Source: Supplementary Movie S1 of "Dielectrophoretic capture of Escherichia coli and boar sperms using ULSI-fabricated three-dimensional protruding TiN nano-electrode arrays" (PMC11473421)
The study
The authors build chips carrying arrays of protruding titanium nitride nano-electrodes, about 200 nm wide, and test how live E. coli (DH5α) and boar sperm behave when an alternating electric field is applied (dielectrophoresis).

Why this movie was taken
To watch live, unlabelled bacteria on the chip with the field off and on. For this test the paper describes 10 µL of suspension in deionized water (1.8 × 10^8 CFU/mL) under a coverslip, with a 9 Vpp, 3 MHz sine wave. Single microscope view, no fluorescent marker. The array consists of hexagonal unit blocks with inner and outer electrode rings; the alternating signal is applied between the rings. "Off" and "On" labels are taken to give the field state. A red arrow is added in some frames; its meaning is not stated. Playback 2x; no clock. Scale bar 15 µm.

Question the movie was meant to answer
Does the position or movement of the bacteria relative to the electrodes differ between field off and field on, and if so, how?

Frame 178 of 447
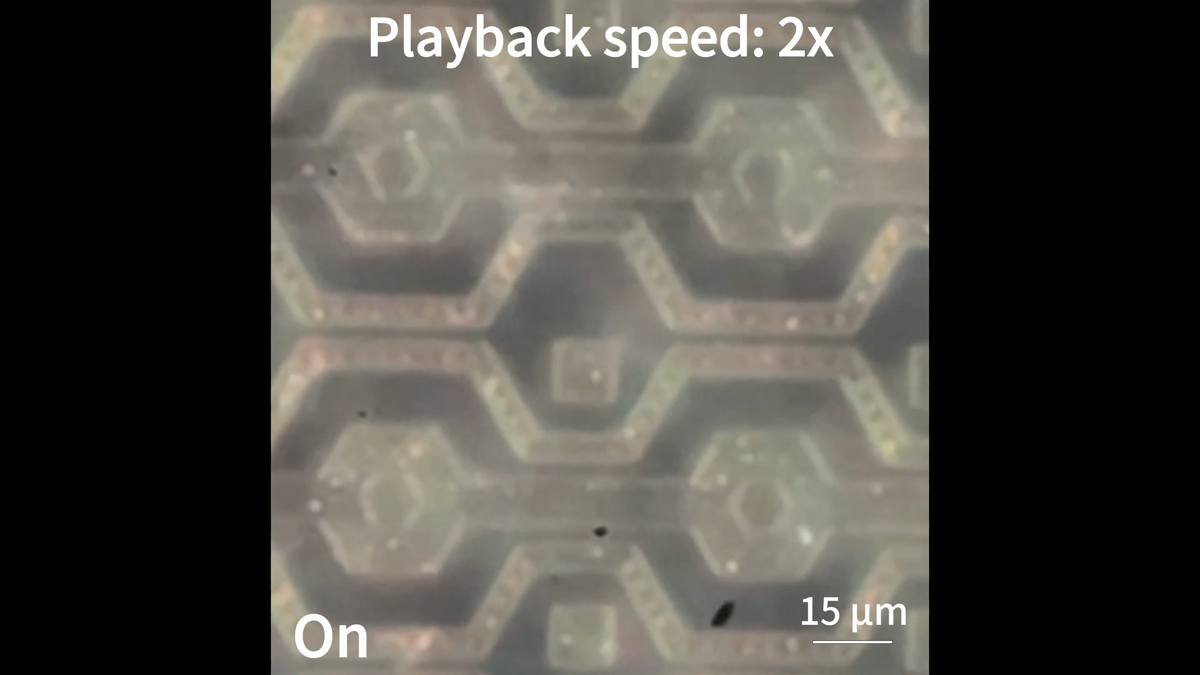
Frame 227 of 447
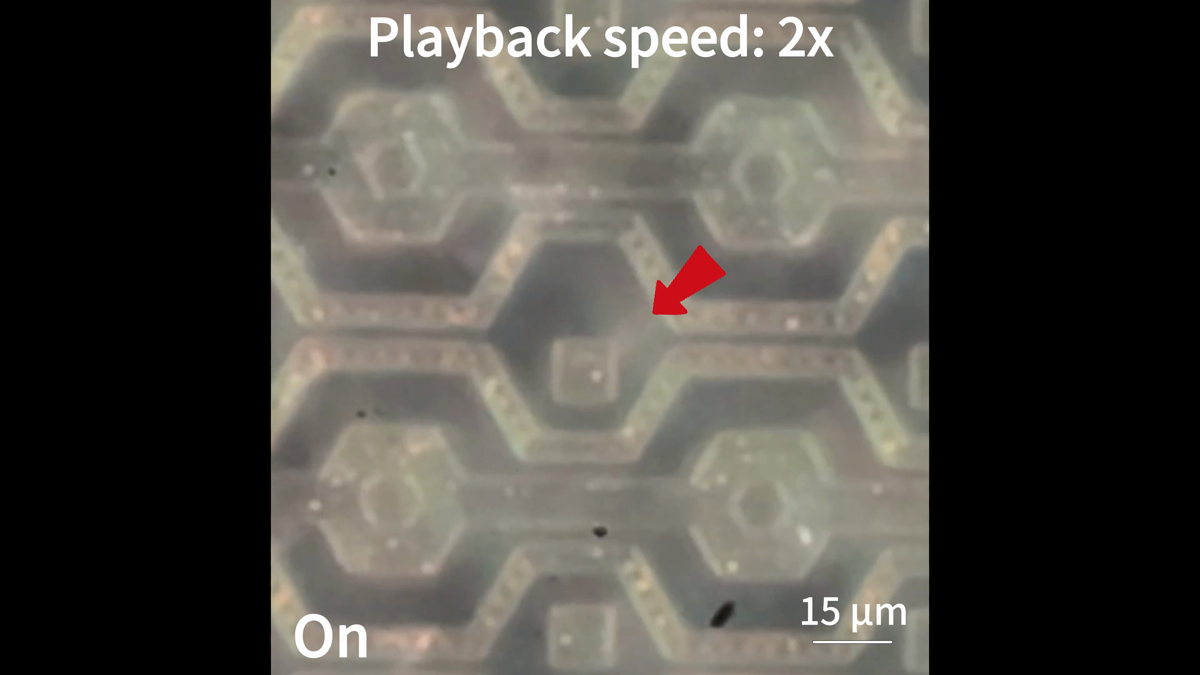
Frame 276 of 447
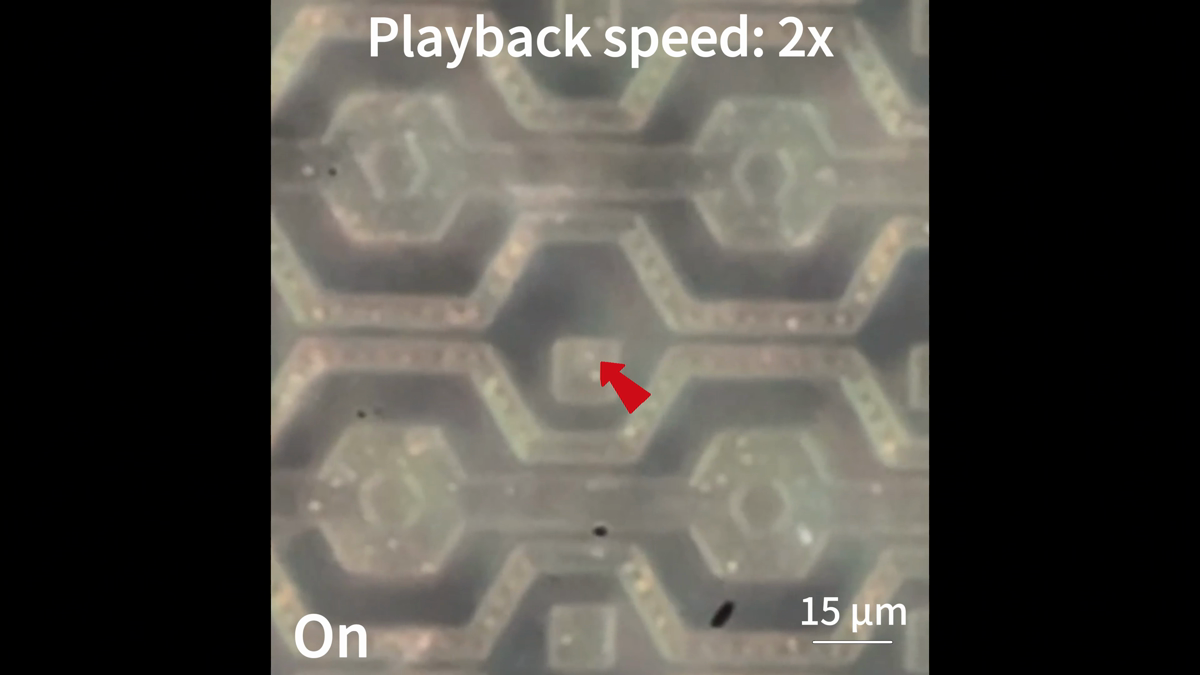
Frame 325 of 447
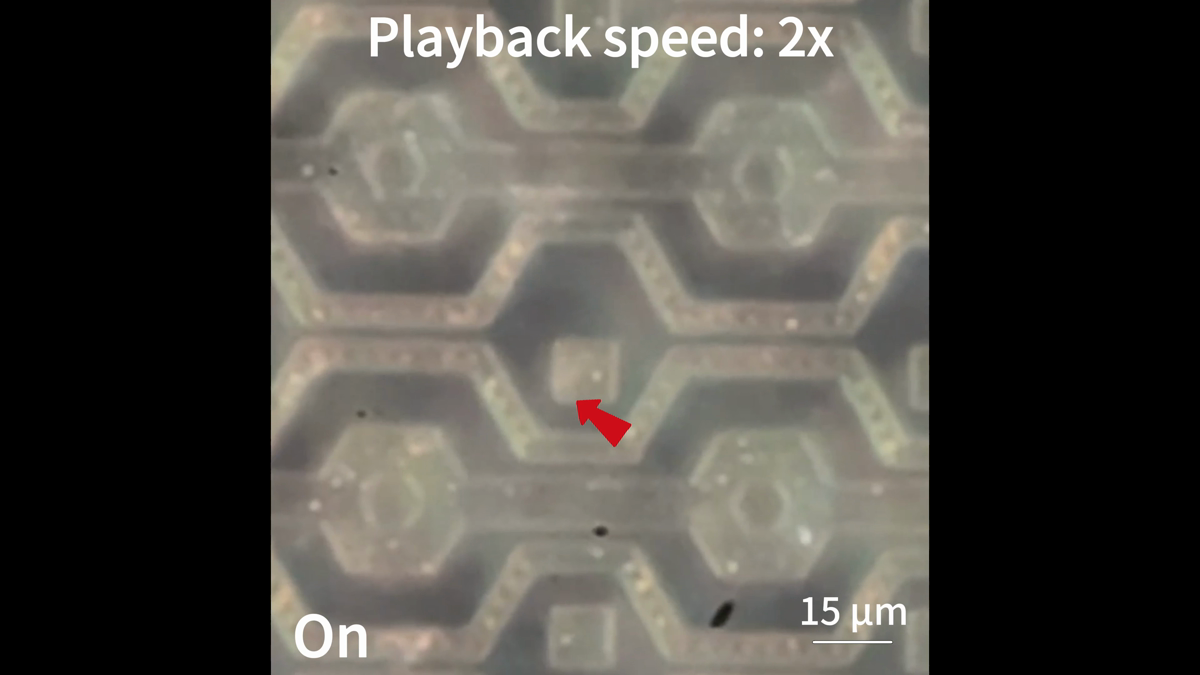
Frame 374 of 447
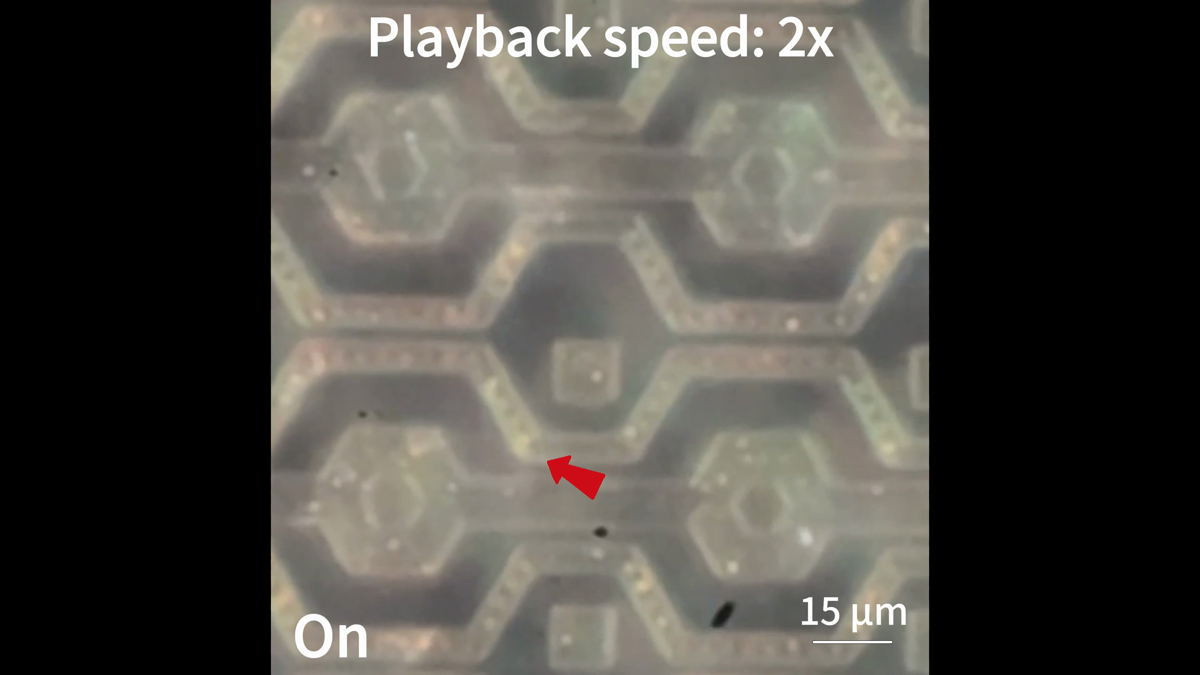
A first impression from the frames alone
Slow wandering over the pad, then an accelerating snap to a ring corner. Seen: the hazy cell hovers beside the pad, drifts over it for about 100 frames, leaves at its lower left, and covers the last 12 µm in a few frames with growing steps (about 2, 3 and 7 µm per frame in the notes). It then stays at the corner to the end. Known: dielectrophoretic force scales with the gradient of the squared field, so a sharp capture range is expected. Inference: the pad is a weak-field waiting zone, and the step lengths give a rough force-distance curve for a single cell. Field-driven flow could add to the motion, although AC electro-osmosis is usually weak at megahertz frequencies.

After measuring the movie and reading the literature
A drifting bacterium jumps onto an electrode corner
With the electric field on, one blurry bacterium (or small clump) wandered beside and over an inactive square pad, then crossed about 11 µm in two usable picture steps and stayed on a nearby electrode corner; this fits ordinary dielectrophoretic capture, and repeated frames make the movie unfit for a force curve.

The cause of this jump could not be tested: there are no tracer beads, no voltage series, no depth and no true frame times. The one available control, field off against on, is too small to decide. After inspection by eye, 2 of 22 tracks with the field on contain a clean jump and 0 of 26 with it off; before inspection the detector had flagged 3 and 4, so the raw count went the other way, and one off case may be a slower real shift.

What is seen concerns one object. The title card says E. coli in deionised water, 3 MHz, 9 Vpp, so this is not the sperm movie. A hazy bacterium or small clump hovers beside the square pad, moves over it for about 100 frames and leaves at its lower left. While wandering it never moves more than 3.0 µm in three frames. Between 347 and 350 it crosses about 11 µm to a corner of the outer ring, where brightness rises from about 161 to 177 and stays at 172-174 to the end (lengths rescaled by the 79-pixel bar of). A second object jumps 5.5 µm at 393-394 onto an inner hexagon and stays; it does not start over a pad.

The series of growing steps does not hold. Every third displayed frame nearly repeats the previous one, and frame 348 is such a repeat. The reader's first step is measurement error. Two moves remain, about 2.6 and 6.3 µm, and the blob dims as it goes, so part of the path may be vertical. The last move is the longer, but this is not a force-distance curve.

The likely reading is ordinary positive dielectrophoresis: free drift where the gradient is weak, then a pull that steepens near an electrode. That accelerated motion near electrodes reflects the changing force is already stated in print, and the boundary between Brownian motion and capture has been measured as a trapping volume. The source paper reports capture, labels the pad region inactive and marks some uncaptured cells over pads in Figure 9B; it tracks no motion. Against a lasting refuge, Video2 at 20 Vpp shows motion falling from 2.55 to 0.70 with the field on, with no visible excess over pads, and recovering to 3.06 off.

So the jump and the stay are real in 1 of 1 object described, the step curve is not, and what remains as new is one more example on this chip.

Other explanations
1. Change of depth or focus adds to the apparent motion. For: peak 39 to 20 over 342-347. Against: cannot alone give 11 µm sideways. Likely a contributor (40%).
2. Field-driven flow as main cause. For: no tracers, not excluded. Against: lasting stop at an electrode; AC electro-osmosis usually weak at megahertz (established knowledge). 12%.
3. Frame conversion made the jump look sharper. For: repeats every third frame. Against: displacement and lasting corner brightness are real. Below 5% for the event itself; about 85% that the step lengths are unusable as a curve.
4. Chance diffusion then sticking. For: one off-phase blob (frame 88) may shift 7.9 µm over several frames. Against: 11.1 µm in 3 frames against a 3.0 µm maximum for this object. About 5%.
5. Two objects joined by eye, as happened in most flagged off cases. Against: start site empties between 348 and 349 (18.5 to 3.9) and the blob is at an intermediate place in 349. Below 5%.

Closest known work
Nearest: PMC9323334 (opened, passages): DEP velocities are proportional to driving forces in water and 'experimentally observed accelerated DEP motion near electrodes is caused by changes in the DEP force'; discusses snap-to-surface. Same principle; a model, not bacteria. Left as new: only one more example, on this chip.
PMC11473421 (opened, source): same chip and capture; motion not tracked.
PMC11342383 (opened, passages): measures the trapping volume inside which DEP beats thermal motion; gold nanoparticles.
PMC7911595 (opened, passages): E. coli drawn to a capture electrode, with simulated trajectories; in flow.
PMC8539052 (opened, passages): model of Brownian plus DEP trajectories.
PMC11983159 (opened, one passage returned): sperm on the follow-up chip.
PMC8880631, PMC6749354 (not opened, abstract openings): DEP velocity or force measurement.

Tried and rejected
- Three-point force-distance curve: frame 348 repeats 347; error about 2 µm.
- My earlier scales 0.27 (wrong row) and 0.155 (misread sheet); replaced by 79 px = 15 µm.
- Tracker after 355 (alternating steps): hops to a second faint patch.
- Raw jump counts (4 of 26 off, 3 of 22 on): not used without inspection; off cases and the on case at 390 are link switches or gradual shifts. Inspection was by eye and not blind.
- Flash at frame 340 on an inner ring, gone at 341: no landing place seen, not counted.
- Pads as lasting refuge at 20 Vpp: late-On Video2 shows no visible excess over pads, although Fig 9B marks some uncaptured cells there.

